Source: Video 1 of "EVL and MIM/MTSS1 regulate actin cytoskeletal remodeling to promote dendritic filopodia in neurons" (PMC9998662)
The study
The authors film dendritic filopodia, thin actin-rich protrusions from dendrites that can be precursors of synapses, in cultured mouse primary cortical neurons, and test whether the Ena/VASP family of actin elongation factors has a role in them.

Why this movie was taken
It compares knockdown of two family members with a control. Live neurons at day 11 in vitro, given shRNA lentivirus on day 7. Five rows, labelled in the frames: non-targeting control (n.t. shRNA), shMena #1 and #2 (targeting Enah, the gene for MENA), shEvl #1 and #2 (targeting Evl). Each row is a segment of dendrite. Left: brightfield overlaid with EGFP-LifeAct, which labels F-actin; right: EGFP-LifeAct alone. Colour codes LifeAct intensity (dark to magenta to white), not a second marker. The shRNA vector also carries TurboRFP to identify expressing cells; it is not listed among the channels shown. TIRF microscopy, one frame per 5 s, clock 0 to 300 s. Scale bar 10 µm.

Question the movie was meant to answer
Do the shape, length and movement of dendritic protrusions differ between control, Mena-knockdown and Evl-knockdown neurons, and if so how?

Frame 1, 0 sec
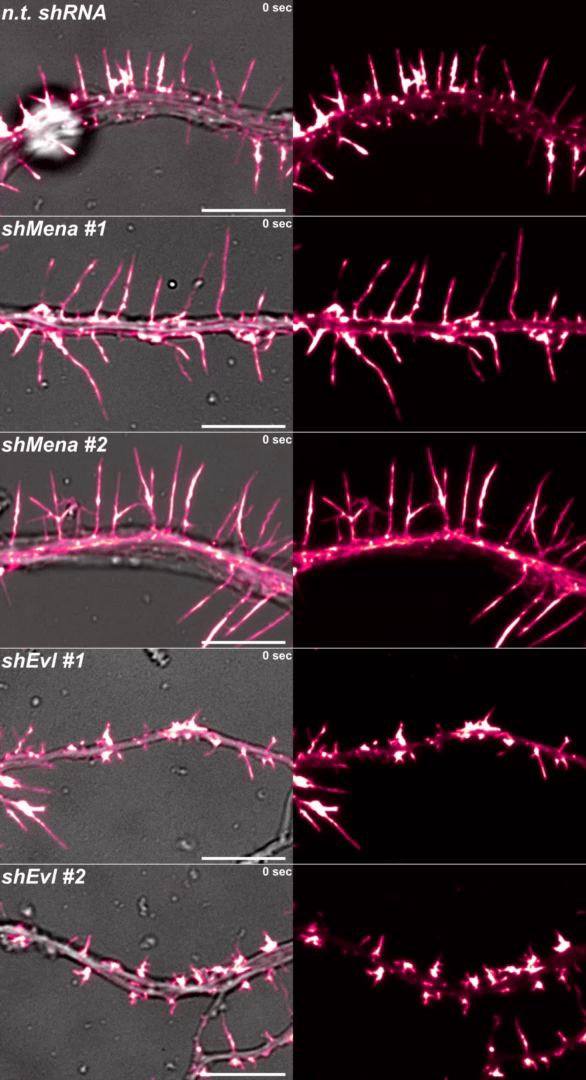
Each dendrite extends filopodia, protrusions supported by bundled F-actin whose barbed ends generally face the tip. Length reflects the balance between actin assembly at the tip and retrograde flow plus disassembly. Ena/VASP proteins are known to speed elongation and keep barbed ends growing despite capping protein [PMC10047565], while Arp2/3 typically builds branched networks. Synaptic contact can stabilise a filopodium as a spine precursor. The experiment asks whether MENA and EVL are each needed for this, or can substitute for one another.

Four days after shRNA delivery, the dendrites already differ. The control dendrite bears many slender filopodia, mostly about 3–6 µm long, some with dense LifeAct signal along the shaft or base. Both Mena-knockdown dendrites make filopodia at least as long, the longest about 10–13 µm and a few branched, so losing MENA has not blocked elongation here. Both Evl-knockdown segments instead carry mostly F-actin-rich stubs and splayed tufts of about 2–3 µm. Their actin still assembles but rarely extends into a long bundle, perhaps because branched networks persist where elongation fails. The block is incomplete: the shEvl #1 dendrite itself keeps two slender protrusions of about 4 µm, and longer filopodia stand in a cluster beside it and on a neighbouring neurite in shEvl #2, whose knockdown status is unclear. These are single segments, and one frame cannot show dynamics.

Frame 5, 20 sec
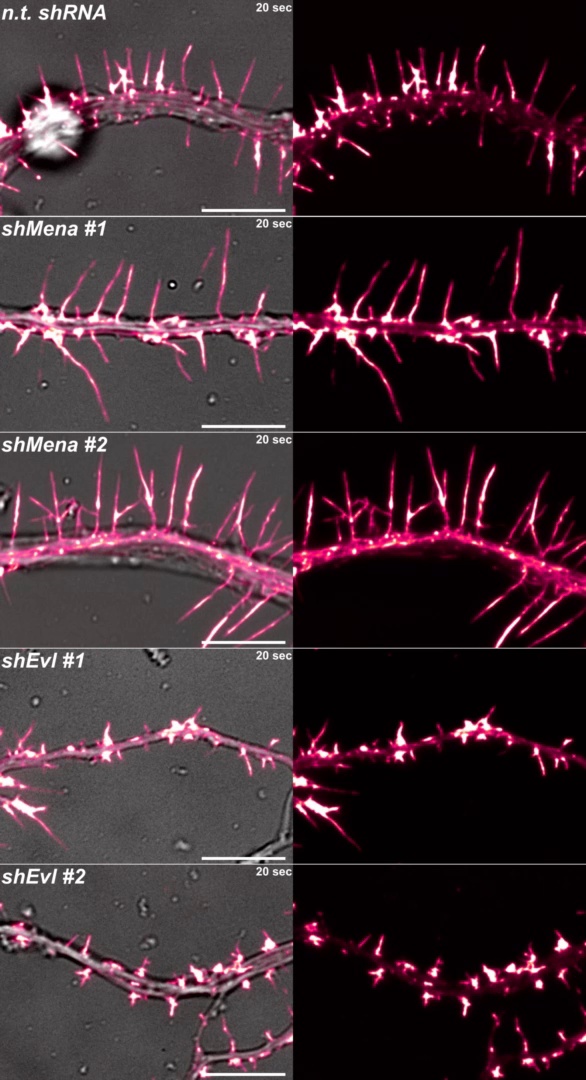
Filopodia in control and Mena-knockdown neurons are remodelling their F-actin while mostly holding their length, consistent with tip assembly roughly balancing retrograde flow and disassembly over these 20 seconds. In the control, one filopodium on the upper side lengthens slightly and gains LifeAct signal, whereas another below the dendrite thins to a weak shaft with a bright tip. One Mena #1 filopodium fades along its proximal shaft while its distal end stays put. That is not clear retraction; the shaft may have lost F-actin or lifted out of the TIRF field. A short protrusion also emerges between two long neighbours, so initiation continues despite Mena knockdown. Mena #2 is nearly static.

The Evl-knockdown stubs are not inert: small spikes within the tufts change shape, and one short shEvl #1 protrusion appears to shorten slightly, but none grows into a long filopodium. This fits continuing actin turnover with poor sustained elongation, although 20 seconds is too short to compare motility.

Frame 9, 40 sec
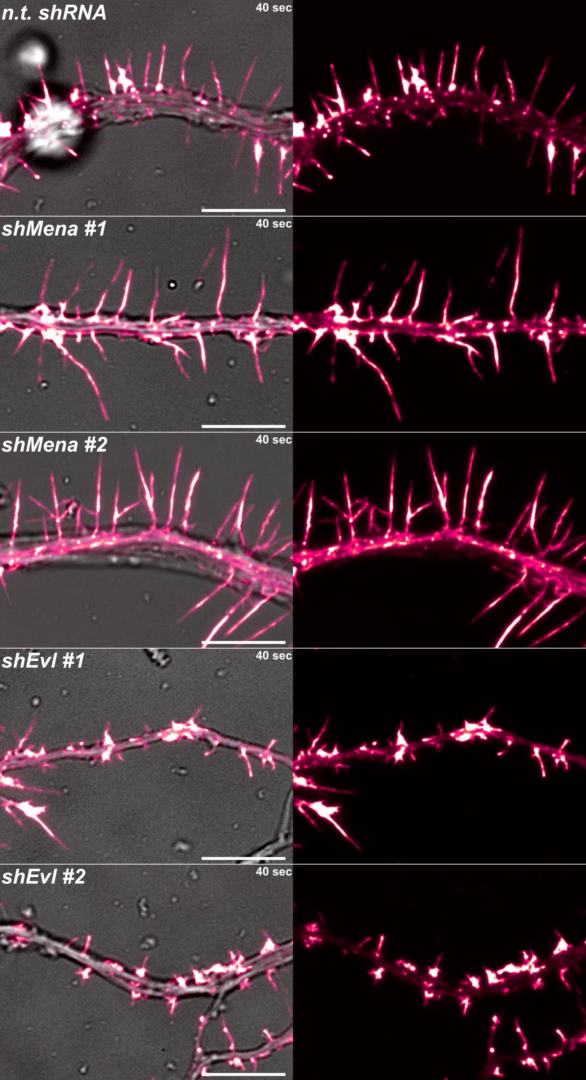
The filopodia are now losing F-actin unevenly along their shafts, so turnover continues while most tips move little. The clearest case is a long Mena #1 filopodium near the large actin cluster. Its continuous bundle thins, breaks into faint pieces from 30 s and ends as a bright forked base with dim fragments beyond. If assembly had fallen behind disassembly, the bundle could break up like this, but a shaft lifting out of the TIRF field would also fade. A shorter Mena #1 filopodium farther along lengthens by about 0.7 µm as one of the central pair shortens by a similar amount, so elongation and withdrawal both persist despite the knockdown. Mena #2 is slower, but one thick filopodium withdraws by about 0.6–0.8 µm.

In the control, the weak shaft noted earlier nearly disappears. A tall central filopodium swaps its dense shaft for a bright base while its tip advances about 0.6 µm, as expected if older filaments flow rearward while new ones add at the tip. A neighbouring tuft broadens.

Evl-knockdown stubs reshape locally: shEvl #2 tufts spread along the dendrite, but no spike becomes a long filopodium. This again fits actin turnover without sustained extension.

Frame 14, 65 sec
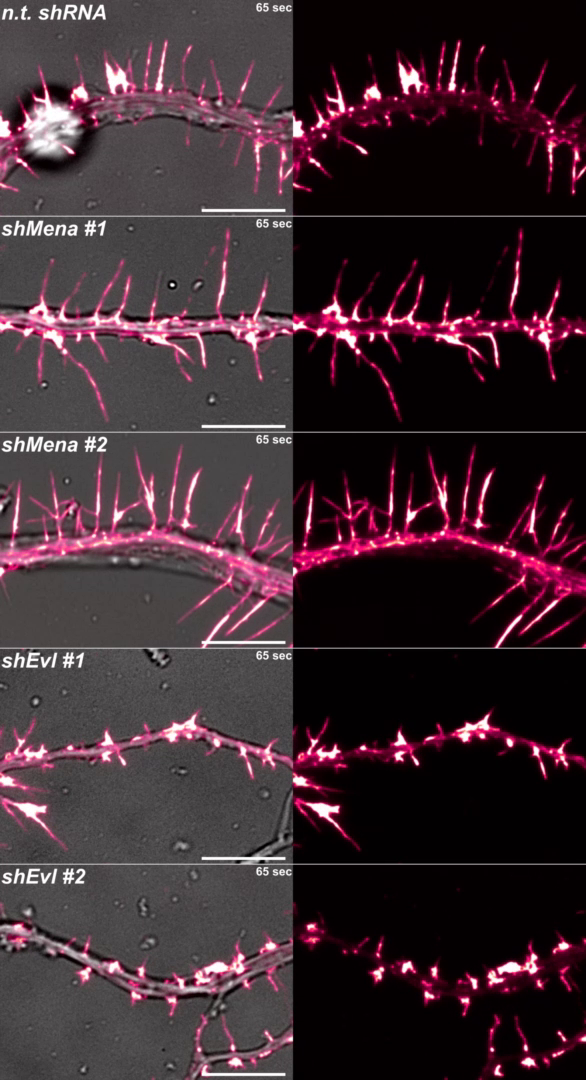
Several filopodia are regaining F-actin along shafts that had faded, so they outlast the loss of a continuous bundle. In Mena #1, the filopodium that seemed to break up beside the large actin cluster recovers a dim, nearly continuous shaft, but its labelled end lies about 2 µm short of where it began. Its actin core has shortened; whether the membrane has too is not shown. An isolated distal fragment farther along becomes linked to the dendrite by a beaded line. In the long Mena #1 filopodia, beads of F-actin drift toward the base while the tip stays put, so retrograde flow is visible here and tip assembly must be roughly matching it. Where it does not, filopodia shorten: one of the central pair has withdrawn from about 6.5 to 5 µm since the start. In Mena #2, a dim zone in one shaft also drifts baseward, more slowly.

In the control, two central filopodia lengthen by about 0.5–1 µm, and a dense swelling on a lower filopodium disperses.

Evl-knockdown actin can still push out a slender process: beneath one shEvl #1 tuft a short spike grows from about 2.3 to 3.1 µm. The tuft above it narrows, and shEvl #2 spikes change shape. Growth there stops short, still consistent with poor sustained elongation rather than halted turnover.

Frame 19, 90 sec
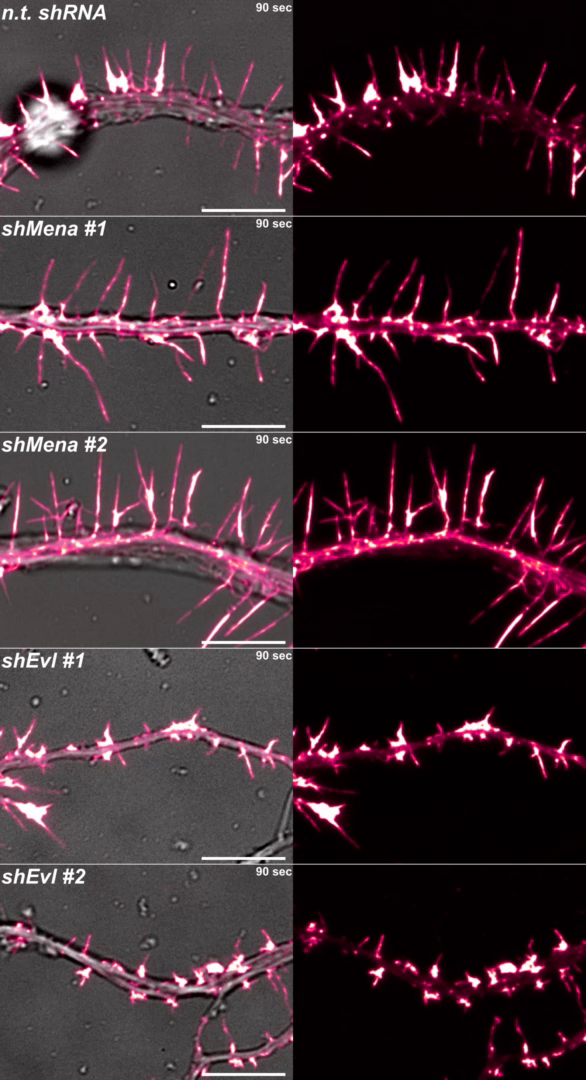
F-actin is shifting toward filopodial bases in the control while several shafts thin. One upper filopodium beside the large tuft becomes denser and broadens into a wedge, and a few lower protrusions on the opposite side dim. Retrograde flow, or local branched assembly at the base, could both produce this; LifeAct intensity alone cannot separate them.

Mena-knockdown filopodia still elongate. The Mena #1 filopodium that had faded and refilled beside the large actin cluster regains the 2 µm it had lost and again reaches its original tip position, although its distal shaft stays dim. That exact return suggests assembly refilled a protrusion whose membrane had stayed out, with a return into the TIRF field still possible. Nearby, the tallest filopodium becomes beaded while holding its length, another shortens slightly and a thin one bends. In Mena #2, one filopodium extends a thin tip by about 1 µm, to just over 10 µm, so long filopodia are growing there too.

In Evl-knockdown dendrites, actin still reorganises within low tufts: an shEvl #1 patch consolidates around one short spike, and a large shEvl #2 patch separates into clumps. Still no stub becomes a long filopodium, and the longer filopodia on the neighbouring shEvl #2 neurite fade.

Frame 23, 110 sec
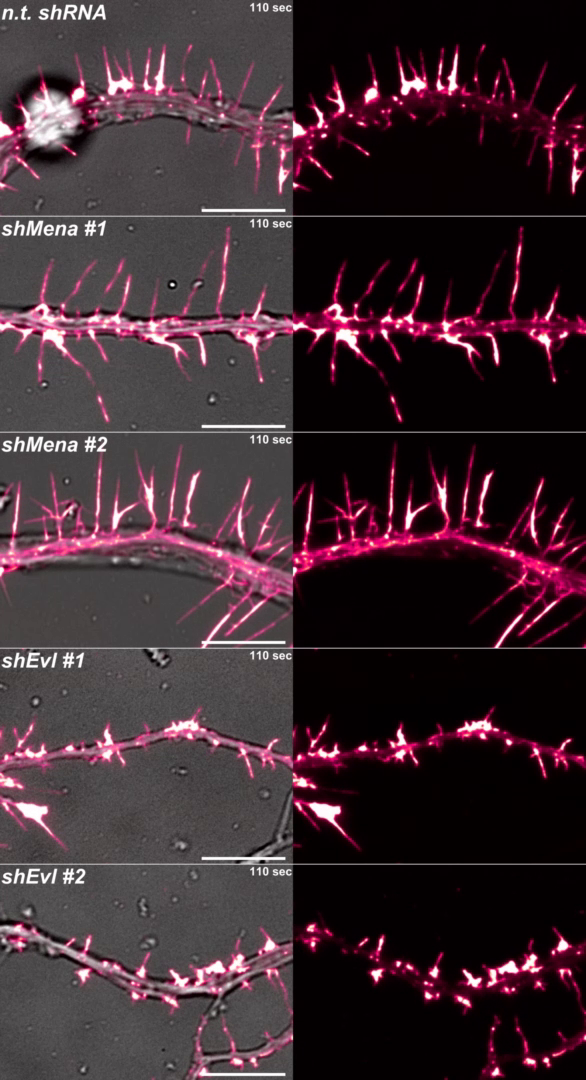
F-actin is thinning from the middle of a Mena #1 filopodium while its distal end survives. The long filopodium below the large actin cluster dims along its mid-shaft by about 100 s, leaving a dense distal segment joined by a faint thread, yet its tip barely moves. Local filament loss or a bundle too thin to detect could explain this, as could the shaft arching out of the TIRF field. The earlier fade and refill in this neuron argues against calling it severing. Nearby, the cluster opens into an arch, and a broad-based protrusion puts out a short new side spike as its longer limb dims, so actin is still remodelled without MENA. In Mena #2, the newly lengthened filopodium holds its extra length, while the distal shaft of a slanted neighbour thins above a dense lower part.

In the control, dense wedges at upper filopodial bases shrink and separate while their slender shafts persist, so the basal build-up was transient.

The large shEvl #1 patch breaks into clumps with small spikes, and shEvl #2 tufts also reshape. Neither yields a long filopodium, so turnover remains uncoupled from sustained extension.

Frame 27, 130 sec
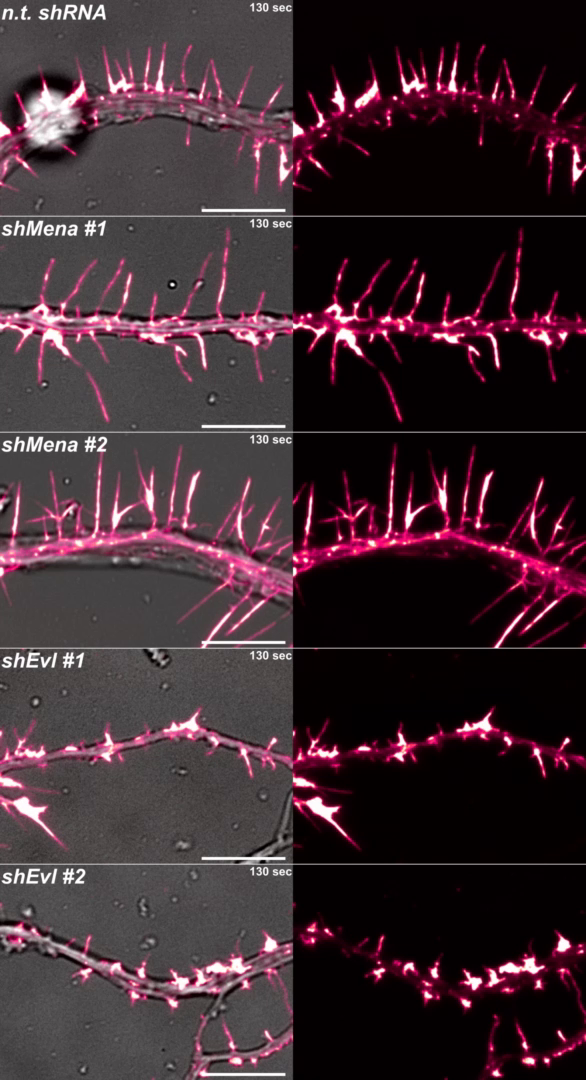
Actin bundles are being rebuilt inside filopodia that outlast their local losses. In Mena #1, the thinned mid-shaft of the long filopodium below the cluster refills by about 125 s while the dense distal segment evens out, its tip in place; the thinnest stretch now lies nearer the base. Filament regrowth, or F-actin carried rearward from the distal segment, could fill the gap, as could the shaft settling back into the TIRF field; either way, the protrusion was not severed. By contrast, a short filopodium midway along this dendrite loses about 1.5 µm of labelled length while its shaft stays continuous, as expected if retrograde flow and disassembly outpace tip assembly. In Mena #2, the slanted filopodium keeps losing distal F-actin above its dense lower part, with its faint tip still in place.

In the control, basal F-actin keeps shrinking in the central group, but the wedge beside it enlarges, so these build-ups are local.

The shEvl #1 patch gathers into a taller, pointed tuft, yet its point stays short, and the slender spike that had grown beneath another tuft withdraws to about 2.5 µm; shEvl #2 clumps only change shape. Actin accumulation there still does not become sustained extension.

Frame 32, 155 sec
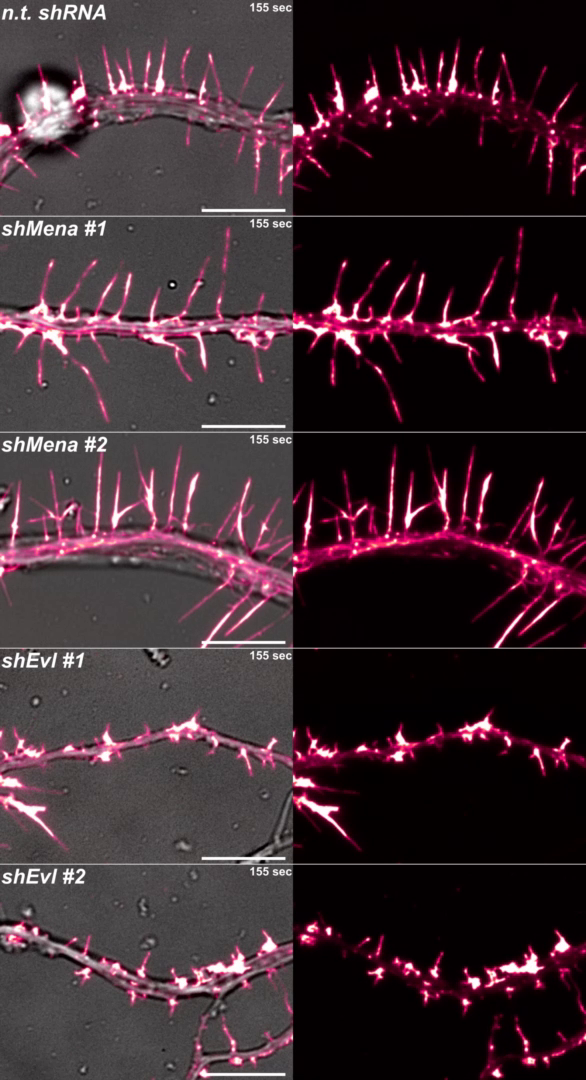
Actin bundles in the filopodia are still gaining and losing filaments locally, and most tips stay in place. In Mena #1, the long filopodium below the large cluster loses its mid-shaft signal again by about 145 s and keeps a dense distal segment. It had refilled earlier, so this is a repeated fluctuation rather than lasting breakdown, perhaps uneven turnover or the shaft moving out of the TIRF field.

A filopodium in the central pair loses continuous F-actin from its distal 1–2 µm, leaving a denser proximal shaft and a faint trace near the old tip. Its actin core has shortened, probably as assembly fell behind retrograde flow and disassembly, but the membrane may not have retracted. In Mena #2, the slanted filopodium's distal shaft fades further.

In the control, the large basal wedge narrows, so this build-up was transient too. A dense patch near the tip of a bent upper filopodium slides about 1 µm toward the base, a direct view of retrograde flow.

The forked protrusion at the cluster end of the shEvl #1 dendrite loses its longer limb, from about 4.5 to 2 µm. The neighbouring cluster narrows from a broad F-actin sheet into separate bundles, although its knockdown level is unknown. Other Evl-knockdown tufts only reshape.

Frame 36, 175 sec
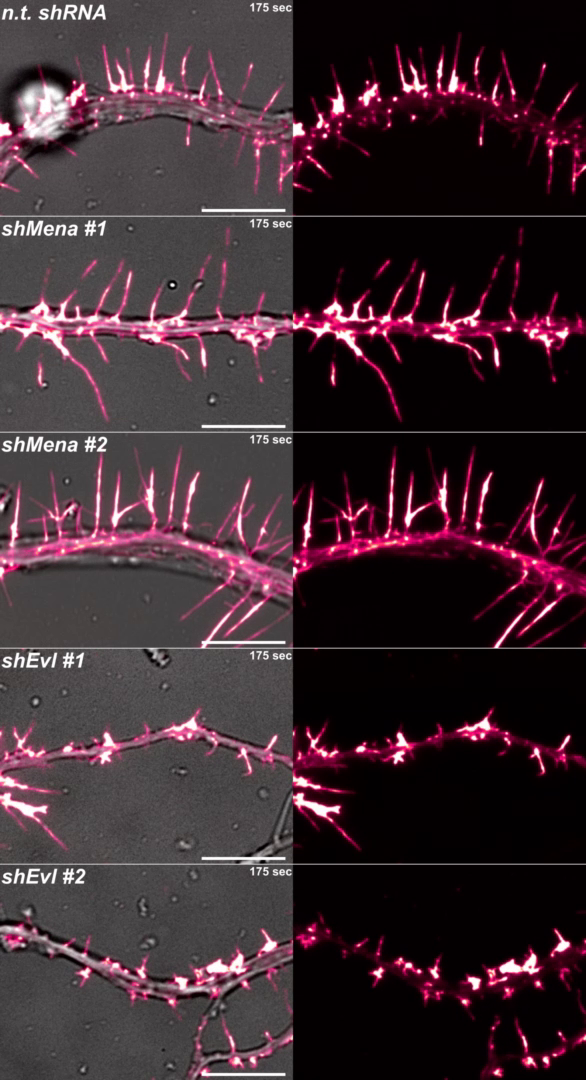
Filopodia in the Mena #1 neuron are refilling some actin bundles while losing others, again with most tips in place. The long filopodium below the large cluster regains its mid-shaft by 160 s as its distal segment dims, completing a second thinning-and-refilling cycle. The central-pair filopodium also regains F-actin out to its old tip, so the apparent shortening at 155 s was more likely temporary bundle loss than retraction. Meanwhile, one filopodium beside the cluster fades distally, its neighbour breaks up along the mid-shaft, and a shorter one below keeps only a dense distal segment. Because neighbours change in opposite directions, a field-wide focus shift cannot explain it; turnover within each bundle probably does, though individual shafts may lift out of the TIRF field. Mena #2 tips mostly hold.

In the control, a lower filopodium concentrates F-actin at its tip without lengthening, while the dense patch in the bent upper filopodium keeps sliding baseward.

In shEvl #1, the forked protrusion's lost limb refills to about 4 µm, too quickly for simple tip growth, so the process itself probably persisted. A thin spike on an shEvl #2 stub shoots out about 1 µm by 165 s and has begun to bend away. Evl-knockdown actin can therefore extend, but only briefly.

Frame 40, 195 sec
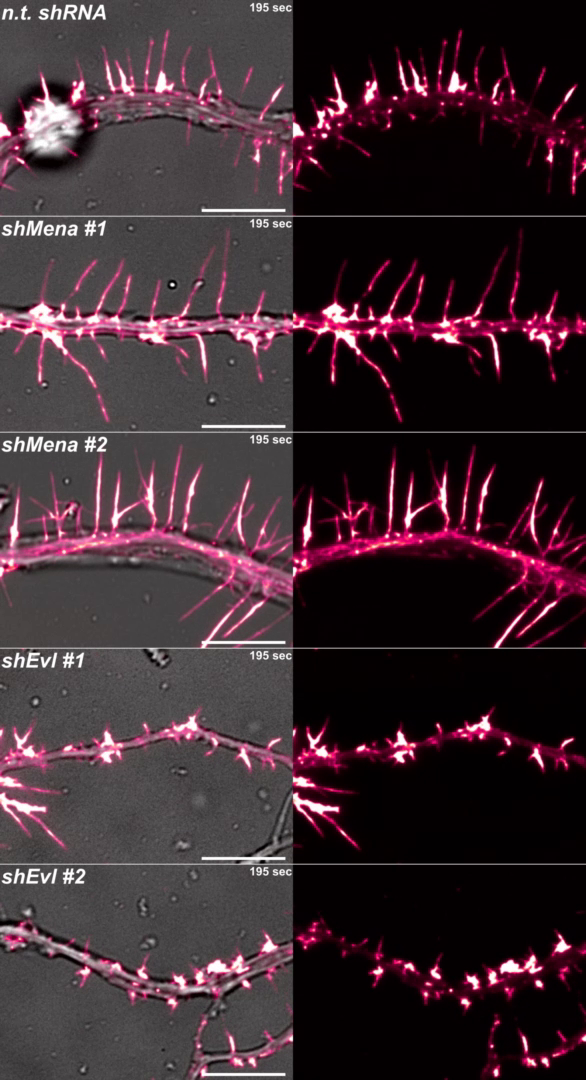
Filopodia in both Mena-knockdown neurons are now growing. In Mena #2, a short limb of the branched pair starts to send out a thin tip, gaining about 0.7 µm, and a thick filopodium regains roughly 0.9 µm that it had lost earlier. In Mena #1, the thicker limb midway along the dendrite gains roughly 0.5–1 µm while its slender neighbour dims into faint fragments. Elongation without much MENA therefore continues in both cells. The broken Mena #1 filopodium beside the large cluster is continuous again by 180 s, and the one below the cluster regains its proximal shaft by about 185 s. Both tips stay near their earlier positions, again favouring reversible bundle turnover or movement through the TIRF field over retraction.

In the control, two central filopodia lengthen by about 0.5–1 µm. The tip-concentrated F-actin of the lower filopodium fades almost completely, so that build-up did not start an extension. The dense patch in the bent upper filopodium nears the base, about 3 µm in a minute from the tip, in step with retrograde flow.

The shEvl #1 tufts regroup, one gaining actin as a spike at the opposite end shortens, and shEvl #2 clumps flatten. The thin shEvl #2 spike is gone by 180 s. None elongates into a lasting filopodium.

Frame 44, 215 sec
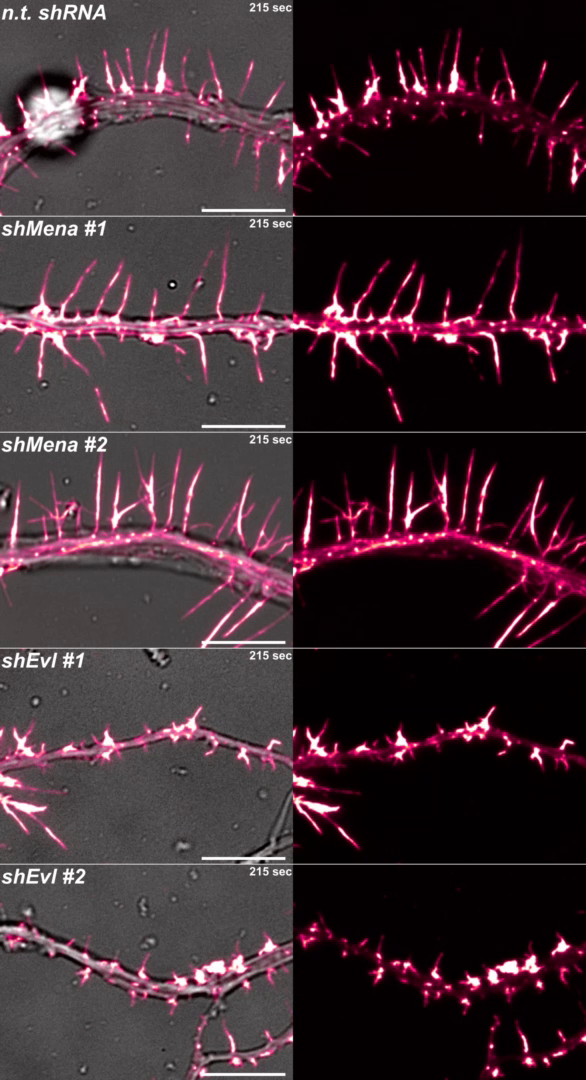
The F-actin bundle in the long Mena #1 filopodium below the large cluster is breaking up for a third time, while the protrusion itself probably persists. Its mid-shaft thins and opens a gap by 205–215 s, yet a distal segment stays near the old tip. Repeated local disassembly and refilling fits this history; the mid-shaft lifting out of the TIRF field remains possible. The slender limb midway along the dendrite stays fragmented, and a short filopodium nearby begins to withdraw. In Mena #2, the limb of the branched pair keeps extending its thin tip, by about 0.5 µm.

In the control, the tall central filopodium refills its distal shaft above its dense base while its tip stays near 8 µm, and its neighbour reaches nearly 1 µm farther. A short upper filopodium has bent into an arch that meets the filopodium beside it. A lower filopodium loses its dense segment as its neighbour gains one.

In shEvl #1, F-actin fills a spike at the dendrite's bend that has stood there since the start, so by 215 s it is dense along its length, but it does not lengthen beyond about 3 µm. Supply of actin to a short process is therefore not enough to extend it here. shEvl #2 clumps mainly change shape.

